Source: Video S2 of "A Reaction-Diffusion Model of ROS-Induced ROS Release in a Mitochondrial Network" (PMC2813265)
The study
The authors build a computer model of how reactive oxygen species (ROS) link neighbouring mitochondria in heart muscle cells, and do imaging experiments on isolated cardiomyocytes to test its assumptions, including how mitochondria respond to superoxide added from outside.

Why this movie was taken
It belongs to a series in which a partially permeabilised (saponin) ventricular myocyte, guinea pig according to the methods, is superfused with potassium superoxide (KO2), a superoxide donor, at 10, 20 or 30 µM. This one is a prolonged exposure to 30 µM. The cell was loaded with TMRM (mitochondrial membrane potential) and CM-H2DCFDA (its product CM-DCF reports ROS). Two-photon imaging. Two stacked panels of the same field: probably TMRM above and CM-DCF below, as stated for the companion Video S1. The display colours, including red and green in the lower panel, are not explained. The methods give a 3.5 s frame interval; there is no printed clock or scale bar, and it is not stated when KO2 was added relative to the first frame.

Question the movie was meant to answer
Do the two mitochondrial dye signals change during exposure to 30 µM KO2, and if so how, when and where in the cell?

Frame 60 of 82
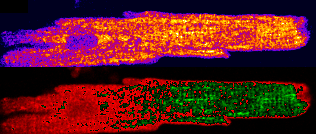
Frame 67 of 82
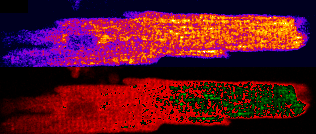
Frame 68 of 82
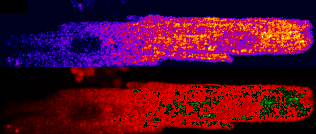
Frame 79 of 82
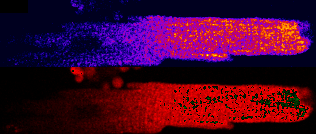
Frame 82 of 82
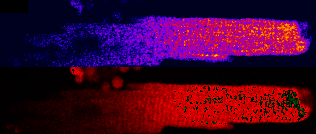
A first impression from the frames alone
TMRM loss retreats as one slow transverse boundary across all mitochondrial rows, from the cleft end toward the shoulder. Seen: TMRM disappears first in both lobes, then around the cleft-side nucleus. By frames 75-82 it ends at a roughly transverse edge near the shoulder while the tip half stays bright. Rows do not visibly fail one at a time, and no fast wave or CM-DCF surge appears. The notes put the retreat at about 0.4 um/s, far slower than published regenerative waves. Inference: a slow permeability or substrate-loss front, or superfusion polarity, would synchronise neighbouring rows in this way. The shoulder may also mark a change in cell thickness that sets where the edge appears.

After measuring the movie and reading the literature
Heart cell mitochondria fail slowly from one end
In the one heart cell filmed at the highest superoxide dose, mitochondria lost their voltage dye first at the split end and later toward the other end, evenly across the cell's width, as a broad slope of loss whose fastest stretch fell in an unfilmed gap.

When heart mitochondria fail under oxidant stress, they may fail row by row, in a fast wave, or slowly along the cell. This movie shows one cell (1 of 1) at 30 uM superoxide donor. There is no vehicle control, pore blocker, flow reversal or second cell, so cause and mechanism are untested.

What is seen: TMRM goes first at the split end and later toward the tip. The half-loss position runs from pixel 11 at frame 60 to 50 at 67, then 115 at 68 to 172 at 82. Strong decay starts later further along. Rows fail evenly: row-to-row variation is 0.02-0.09, against 0.23-0.27 at the end of Video S1, where loss is striped. That contrast is the most interesting part. The outline suggests the same cell (overlap 0.82, mirror control 0.61).

What must be narrowed: frames 67-68 are a cut with refocusing, so about 64 pixels of retreat are unfilmed. The boundary is a slope 25-34 um wide and widening, and it passes the shoulder. Within frames 68-82 a fixed decay rate at each position fits well, so that segment alone does not show a moving front. The contour speed, 0.5-0.6 um/s (0.3-0.4 at deeper loss), depends on an assumed sarcomere length. Before the cut rows differed more in position (SD 8-14 px).

CM-DCF does not simply follow TMRM. It fell cell-wide in frames 49-67 while TMRM near the tip was flat, and near the front after the cut it lagged TMRM. Both are eventually lost at the split end. The authors' pore interpretation is plausible but these pixels do not establish it.

Focus drift is real and dimmed the lobe early on. It does not explain the main loss: comparable drift in frames 1-26 left the middle undimmed, and striations persist in the failed half.

The best reading is graded damage starting at a weak end (0.5). An external gradient (0.2), slow wave (0.1) and energy failure (0.1) remain. The paper reports the collapse and prints its half-dark endpoint in Figure 5A, while calling release complete. The passages and figures opened do not describe the front's path. PMC7519669 models slow spreading failure, but with a laser stimulus. Searches covered titles and abstracts of open papers only. This is a modest, single-cell addition to a known collapse.

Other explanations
External gradient (superfusion or saponin entry along the cell) as main driver, 0.2. For: even rows, long-axis order, broad widening slope. Against or untested: flow direction is not given; the tip edge retreats only slightly (half-level x 303 to 297).
Very slow mitochondrion-to-mitochondrion wave, 0.1. For: similar contour speed before and after the cut; travelling slope beats stationary slope. Against: slope broadens, local decay lasts many frames, fixed-rate decay fits the last segment; the paper's waves are 22 um/s.
Energy or substrate failure without a large pore, 0.1. For: TMRM loss ahead of CM-DCF at x 120-165. Against: medium contained pyruvate and ATP; CM-DCF is eventually lost.
Focus drift as main cause, 0.05. For: drift occurs in each segment and dimmed the lobe in frames 1-26 (138 to 93, back to 109 on refocus). Against: similar drift in segment 1 did not dim x 105-150 (128 to 135, 130 to 143), whereas frames 68-82 took it from 68 to 32 and 90 to 49; refocus at 68 did not restore the cleft end; striations persist in the failed half.
Bleaching or gain change, 0.03: may explain the global steps at cuts and cell-wide CM-DCF decline, not the spatial order of TMRM loss.
Thickness change at the shoulder setting the edge, 0.02: the contour passes it.

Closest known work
Nearest opened: PMC2813265 (source; passages and figures). Same event, endpoint picture and dye loss. Left as new: the spatial order, evenness across rows compared with Video S1, contour speed, and the mismatch between the two dyes, all from one cell.
PMC7519669 (passages opened): model in which peroxide build-up gives slow, irreversible depolarisation around a stimulated site; similar slow failure, but a simulation with laser stimulus and no dye-release front.
PMC9146742 and PMC9647522 (abstracts seen in search only): permeability transition statistics under photon stress; depolarisation separable from high-conductance pore. Neither is a whole-cell front in its abstract.
Searches found no matching front in titles or abstracts of openly licensed papers; older closed papers were not reachable.

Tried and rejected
Earlier claim that the two dyes fall together everywhere: withdrawn, checks contradict it. Earlier first row measure: edge-distorted, replaced by checks. Focus drift as whole cause: not supported, though it contributes at lobes and tip. Shoulder as stopping point: rejected. Red/green edge as a separate signal: palette effect. Movement proved from frames 68-82 alone: not achieved. S4 as comparison: half-fall within about 4 frames across the cell, clock about 1.5 s per frame, leaving single bright mitochondria. S3 half-fall too shallow for a front measure. S1's row contrast was low at mid-movie (0.05) and high only in its last frames.

